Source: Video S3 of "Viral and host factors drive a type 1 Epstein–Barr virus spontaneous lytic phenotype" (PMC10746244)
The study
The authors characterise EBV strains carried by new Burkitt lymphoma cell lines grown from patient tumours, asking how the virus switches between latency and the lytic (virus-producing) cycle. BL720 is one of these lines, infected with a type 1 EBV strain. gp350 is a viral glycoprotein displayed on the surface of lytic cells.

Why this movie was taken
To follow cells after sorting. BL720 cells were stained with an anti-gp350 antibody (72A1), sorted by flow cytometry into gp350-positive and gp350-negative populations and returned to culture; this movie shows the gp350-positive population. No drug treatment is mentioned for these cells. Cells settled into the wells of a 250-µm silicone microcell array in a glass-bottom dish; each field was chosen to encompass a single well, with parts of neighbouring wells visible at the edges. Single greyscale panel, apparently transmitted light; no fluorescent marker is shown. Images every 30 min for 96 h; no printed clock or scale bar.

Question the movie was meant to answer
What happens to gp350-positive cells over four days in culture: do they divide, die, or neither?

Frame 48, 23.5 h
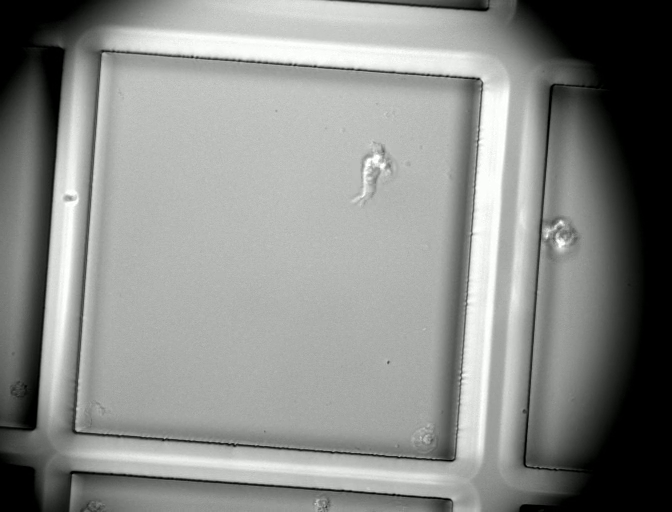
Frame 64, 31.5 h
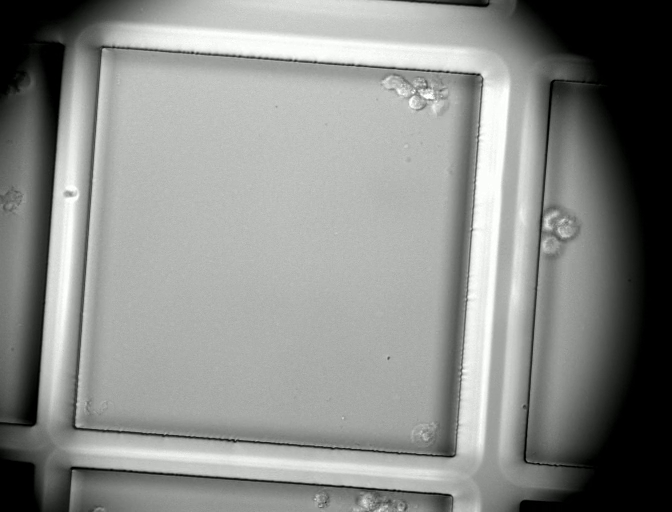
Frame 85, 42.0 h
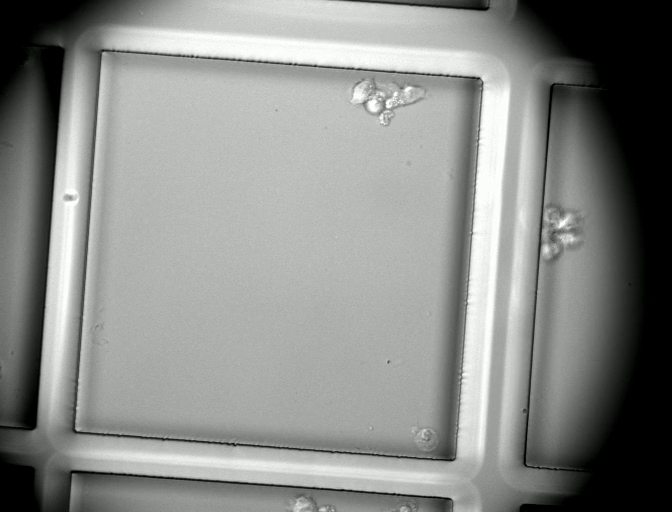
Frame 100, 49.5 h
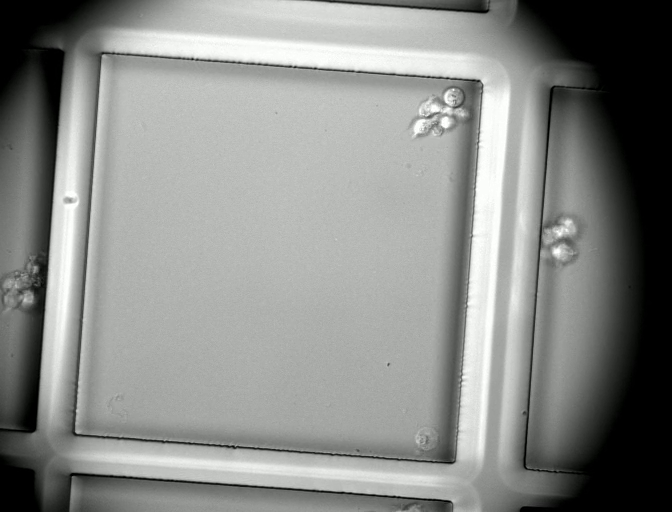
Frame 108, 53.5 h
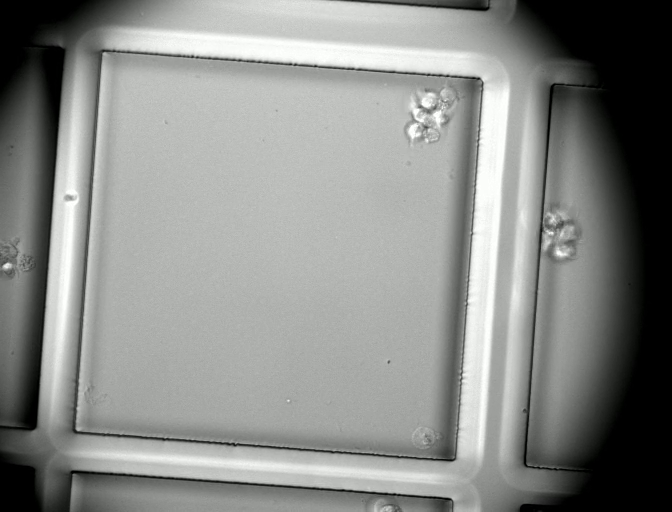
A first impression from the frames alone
Cells sorted as gp350-positive appear to proliferate before stalling. Seen: a large elongated leader is present at 27 h. The notes record a 17-µm sphere at 27.5 h and two elongated cells in its place by 28-28.5 h. By 42-43.5 h about four non-granular bodies plus one granular body can be separated, and no cell is seen entering this closed well. Established: gp350 is a late lytic product, and late lytic cells are usually expected to arrest and die. Inference: at least one cell sorted as gp350-positive kept or regained the ability to cycle. Bound virions on a latent cell, incomplete lytic expression, reversion to latency or a sorting contaminant could all explain it. Cleavage was never captured.

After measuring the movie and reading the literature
Cells sorted as virus-producing can still divide
In this movie one tumour cell, sorted because it carried a late Epstein-Barr virus surface protein, very probably rounds up and splits in two about 28 hours later, which is what the source paper itself reports and counts.

Three things could not be tested on this file: cleavage itself (30 min gaps), chromosomes (no label), and whether the dividing cell was making late lytic protein (no gp350 signal after sorting). EBV's gp350 is made late in the virus-producing cycle, and a cell that makes it is usually expected to arrest and die. The first reader saw what looked like a division in a cell sorted for gp350.

What is seen: one probable division in the central well. Three principal cells gather in a corner by frame 9: a large crawling cell, a small smooth round cell, and one that turns granular and looks dead. At frame 56 (27.5 h) the large cell is a single sphere, 17 µm by eye and 15 µm by edge fit. At frames 57-58 two large elongated bodies have replaced it, with both companions still visible. No other cell is nearby. This is best read as mitosis; a small fourth lobe beforehand keeps the exact total uncertain.

It repeats. Of four other gp350-positive movies, three show a clear one-to-two event: S1 at frames 58-60, S2 at 62-66 and S4 at 43-46. S5 shows a probable one at 82-84. In the single gp350-negative movie, S6, I could not track a division, because separate cells merged. The comparison between positive and negative cells therefore rests on the paper's counts, not on mine.

'Before stalling' is weak. The central cluster's outline rises from about 600 to 1150 µm2 and is flat after about 57 h, but outlines of stacked cells are not counts, and the neighbouring cluster keeps gaining lobes.

The source paper already makes this point. It states that gp350-positive cells divide as often as negative ones, plots about 67% against 60% of wells with division (three experiments against one, ten wells each), and prints stills of a dividing cell. Its Discussion says low-level virus production does not appear to kill these cells. Against a simple picture, about a quarter of gp350-positive BL720 cells are Annexin V positive, and the gB check for bound virions was done on bulk cells, where the BL720 gp350 signal is a modest shoulder. Whether a dividing cell had completed, aborted or left the lytic programme stays open. Related single-cell RNA work describes abortive and reprogrammed states after induced reactivation, without filmed division.

Verdict: real and well read, and the main result the movie was published to show. Little is left as new.

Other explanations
1. Two stacked cells separated, no division: about 5%. For: crowded, one focal plane. Against: the frame 56 body has one continuous outline and both companions are visible before and after.
2. The divider was a gp350-negative sorting contaminant: about 15-20%. For: weak, shoulder-like gp350 staining. Against: events in 5 of 5 positive movies including this one (4 others: 3 clear, 1 probable), and a mean of about 67% of wells in 3 experiments of 10 wells. But published movies may have been chosen for division, and a well counts if any one cell divides.
3. Latent cell carrying bound virions or shed gp350: about 10-15%. Against: intracellular gB at a similar rate, though in bulk cells and not a same-cell double stain.
4. 'Stalling' as a late lytic arrest: not established. Cell overlap, confinement, light or exhaustion would do the same; the neighbour keeps growing, and gp350-negative S6 also breaks up late.

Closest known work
PMC10746244 (the source; opened) is nearest: same cells, same movie, same claim, with well counts and flow cytometry. Left over as new: only the timing of this one cell's rounding (27.5 h) and an unproven later plateau.
PMC11563402 (opened at passages): single-cell RNA study of induced EBV reactivation; abortive, reprogrammed and host-shutoff states, most fully lytic cells said to be likely to die, gp350+ cells found in the S-phase gate. Differs: induced P3HR1-ZHT cells, no filmed division.
PMC7888302 (not opened, abstract only): abortive lytic infection on the way to latency in newly infected Akata cells; related idea, different event.

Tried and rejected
A local-contrast segmentation gave a flat 1050-1360 µm2 from the first frames, when only two or three cells were in the corner; it failed that visible check and was dropped. The median-background version outlines the cluster in the overlays but is used only for the coarse trend; in S5 it falls and rises (1203, 963, 705, 952, 1434 µm2) because the cluster leaves the measured box. A second mitosis was sought at frames 121-138: a large round cell persists without clear doubling. Between frames 66 and 96 lobe counts vary too much to call one. My earlier statement that S6 'gains cells' by division is withdrawn: on close view arrivals and merging explain the early cluster. Stage drift is up to 6 px and frame differences show no repeated or spliced frames.

